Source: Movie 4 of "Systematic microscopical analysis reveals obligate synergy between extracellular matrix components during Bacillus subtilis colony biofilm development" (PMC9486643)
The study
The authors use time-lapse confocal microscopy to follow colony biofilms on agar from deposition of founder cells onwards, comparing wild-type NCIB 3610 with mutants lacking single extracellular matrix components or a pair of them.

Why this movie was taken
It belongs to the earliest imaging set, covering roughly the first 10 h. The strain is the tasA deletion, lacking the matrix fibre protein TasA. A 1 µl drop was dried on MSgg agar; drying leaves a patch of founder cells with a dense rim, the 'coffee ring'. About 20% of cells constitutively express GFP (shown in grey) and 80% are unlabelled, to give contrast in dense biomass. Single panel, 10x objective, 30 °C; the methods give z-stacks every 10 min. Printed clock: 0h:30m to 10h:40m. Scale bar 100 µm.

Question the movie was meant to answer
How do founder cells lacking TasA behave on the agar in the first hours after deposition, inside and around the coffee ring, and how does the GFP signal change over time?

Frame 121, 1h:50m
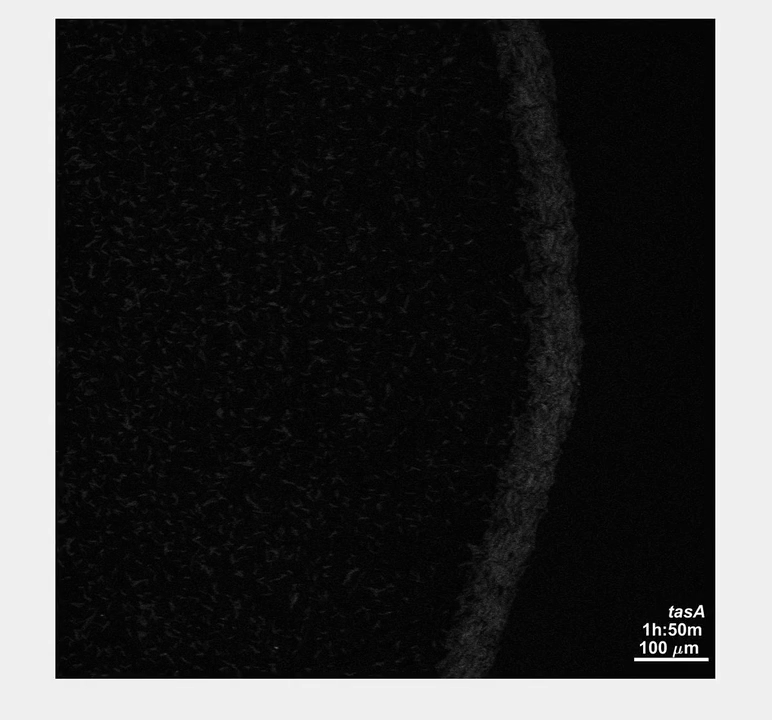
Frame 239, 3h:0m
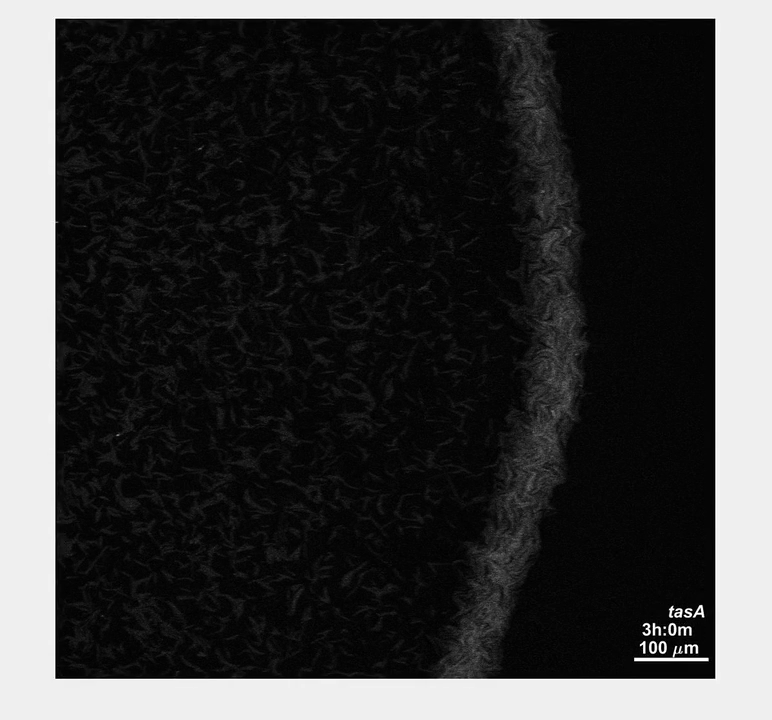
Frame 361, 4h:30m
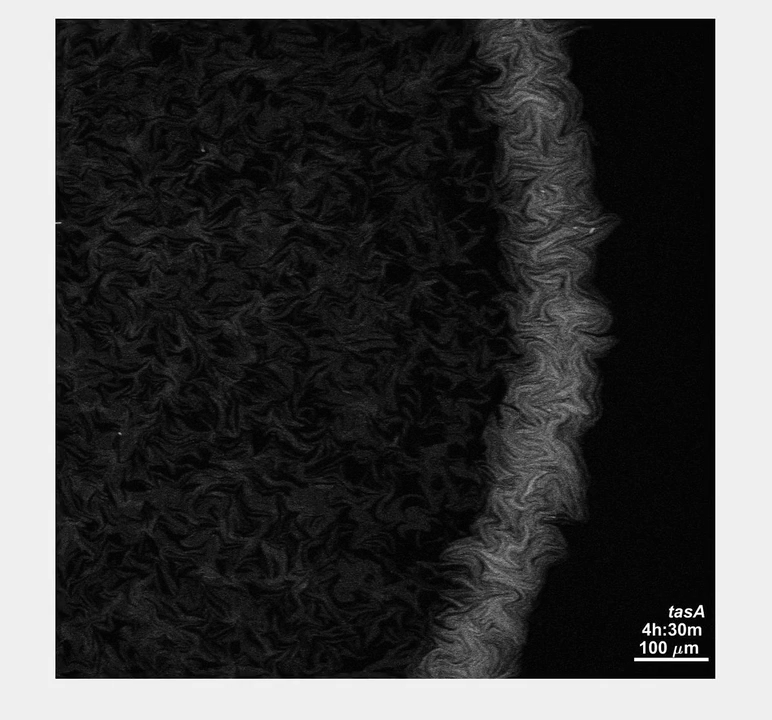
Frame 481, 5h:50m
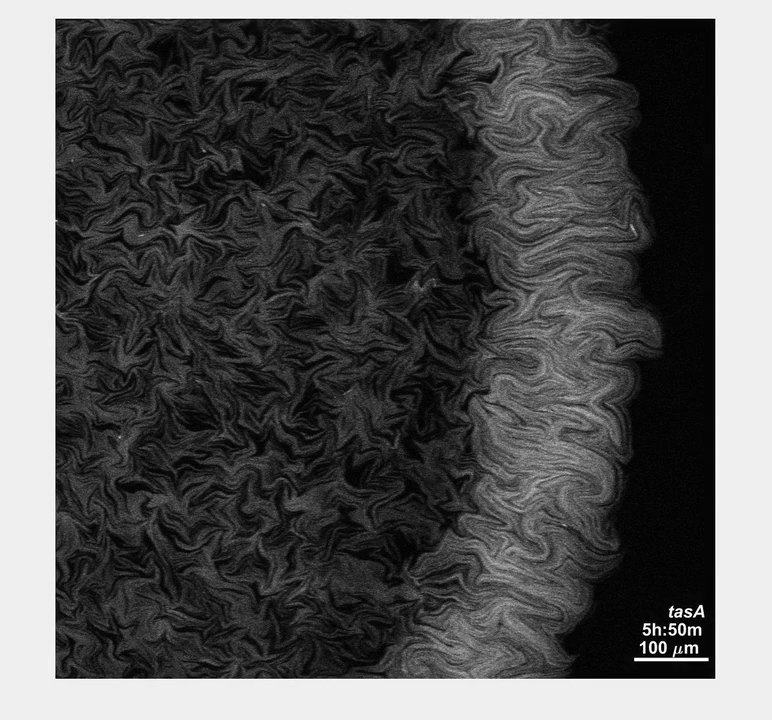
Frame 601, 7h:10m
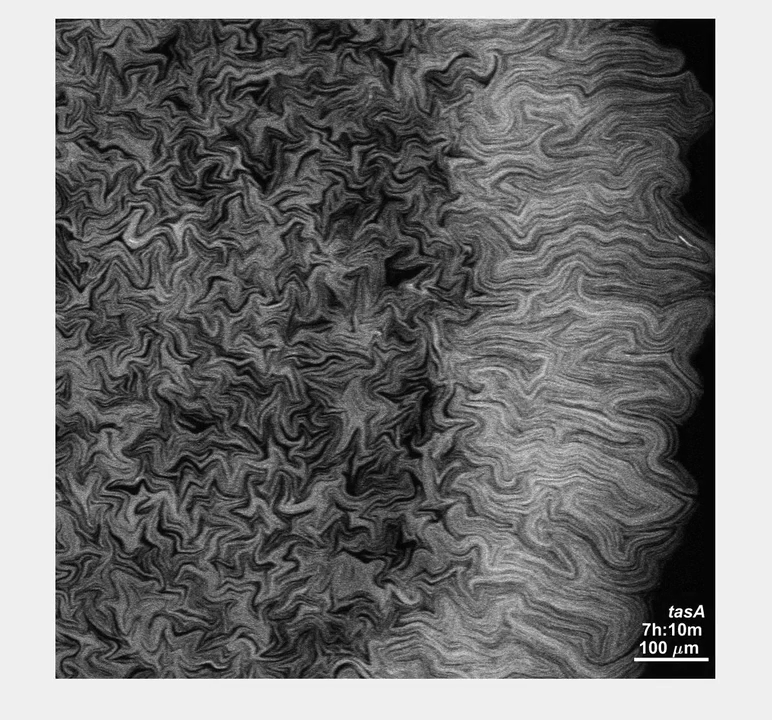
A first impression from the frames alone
Ring and interior may grow at the same rate, with the ring splitting its growth between spreading and brightening. The notes leave unexplained why interior GFP rises proportionally faster than ring GFP. Multiplying the ring's rise in mean GFP by its widening gives a total close to the interior's rise. From 4h30 to 5h50 the ring goes about 1.6-fold in mean times about 1.6-fold in width (135 to 220 µm), or about 2.6-fold, against about 2.4-fold in the interior. From 3h0 to 4h30 it is more than 2-fold times about 1.5, against nearly 3-fold. Front speed divided by the width of the outward-moving belt is also roughly steady (about 35/90 at 4h30 and 65/190 at 7h10, near 0.35 per hour), about half the rate implied by a 60-70 min doubling. Inference: all founders proliferate at a similar rate. The ring puts about half of that into area and half into thickness or signal, while interior cells cannot spread and put everything into filling and thickening. The interior's catch-up would then follow from confinement, with no special regulation of the reporter. The inputs are approximate values from the notes and assume a linear display.

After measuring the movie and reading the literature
Colony rim and centre grow nearly equally fast
In two bacterial colonies, one lacking the fibre protein TasA and one normal, total fluorescence of the dense rim rose almost as fast as that of the sparse centre (6-14% slower when the rim's own material was followed), because the rim turns much of its growth into spreading while the centre cannot spread.

The strict claim fails a test, so that comes first. Following the ring's own material, its integrated GFP grows 6-14% more slowly than the interior's in 4 of 4 windows (two movies, two windows each), and every interval excludes equality. What survives is near-equality, and a geometric reason why the interior's mean brightness catches up.

A drying drop leaves a dense rim and a sparse interior. In the tasA movie the rim's summed signal, taken to its visible edge, rises 2.77-fold and then 2.38-fold over the first reader's intervals; the interior rises 2.88-fold and 2.43-fold. The first reader's sums were sound. The visible inner edge, however, advances into the interior faster than the material does, which flatters the rim. The wild type gives a similar picture: rim faster, then level, with the visible edge; slower with the tracked edge. Four other opened movies start too late to test it.

The split between spreading and brightening is not a constant half. In tasA widening takes 5%, then 37%, 48% and 64% of rim growth; in the wild type it is near 60% from 2.5-4 h. The rim spreads both outwards and inwards, while the interior shows no sustained net flow. Within the rim the outer belt keeps near the interior's rate, but the core falls to about 0.41 per hour in both strains. Crowding or compression by the maximum projection could cause this; z-stacks would decide. Thickness, confinement as cause, and biomass per unit GFP are untested. Interior coverage, a less brightness-dependent measure, supports fast real growth (0.72-0.78 per hour). The result needs a linear display; the wild-type curve lies close to the paper's Fig. 2B and would not under a moderate gamma.

The paper plots only interior squares (Fig. 2) and remarks that constrained cells rise. It reports a 4.3 h founder doubling and contrasts it with 54 min at the later edge. In 6 of 6 comparable regions the reciprocal of the highest normalised gradient is 4.1-4.7 h, whereas the logarithmic slope gives 57.5-69 min. The gap thus looks largely definitional; the code was not seen.

Confined growth continuing without in-plane motion is known from chaining B. subtilis (PMC6533293) and, as verticalisation, from E. coli (PMC12106844). New here are the founder-ring budget and the reading of the published rate, for one movie each of two strains.

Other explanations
1. Ring core truly grows slower through crowding, about 35%. FOR: 4 of 4 tracked windows, core budget falling. In tasA the interior slows similarly at comparable brightness (0.50 at 66, 0.41 at 90 levels; ring core about 0.52 at 69, 0.48 at 84). AGAINST: in WT the core is lower than an equally bright interior (0.35 at 46 v 0.49 at 42), so brightness alone does not explain it.
2. Projection compresses the thick ring, about 30%. FOR: movies are maximum projections, so layers do not fully add; would make the ring look slower. Cannot be separated from rival 1 without z-stacks.
3. Non-linear display, about 5%. Would matter: gamma 0.75 or 1.33 changes the ring-interior gap by up to about 0.13/h. AGAINST: match to Fig. 2B.
4. GFP per cell rises, likely as a contribution (covered-pixel brightness 6.1 to 8.7 at 1-3 h in tasA); inflates absolute rates, does not by itself make regions equal.
5. Equality from boundary choice, partly true: fixed, tracked and half-height edges give 0.57-0.59, 0.59-0.67, 0.65-0.68 v interior 0.67-0.71/h in tasA.

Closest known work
Nearest opened: PMC6533293: in chaining B. subtilis the centre becomes stationary yet its GFP shows growth does not slow. Same: confined cells keep growing without in-plane motion. Left as new: a coffee-ring v interior signal budget and its division between area and brightness.
PMC12106844 (opened): E. coli; verticalisation of interior cells, not nutrients, sets linear radial expansion. Same principle, single-cell colonies, later stage.
PMC3498271 (opened): E. coli microcolony goes from monolayer to layers, all cells thought to grow; no founder ring.
PMC9122948 (opened passages): founder density and position shape competition in colony biofilms; no rate comparison found in the passages.
PMC9486643 (source, opened): see above.
PMC6411370: search listing only, not opened.

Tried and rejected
Strict equality: rejected by tracked edges (4 of 4 windows). Constant half-and-half split: rejected. Fixed inner edge: rejected, ring material moves inwards. Brightness alone as the reason the core slows: fits tasA, fails WT. First optical flow gave no output, replaced by correlation PIV. Advective budget returned NaN in a check (overflow in my fit), repaired in a check. PIV underestimates speed within about 10 µm of the front (35 v 57 µm/h at 6 h), so front speed is from segmentation, and outer-ring divergence may be too low. The tracked edge may likewise be biased outwards, because PIV windows (55 µm) mix still interior with moving ring; the tracked and half-height rates probably bracket the truth. Whole-field drift of 3-8 µm/h at 1-1.5 h ignored. Gamma test done. Not possible: z-stacks, cell counts, further early movies.

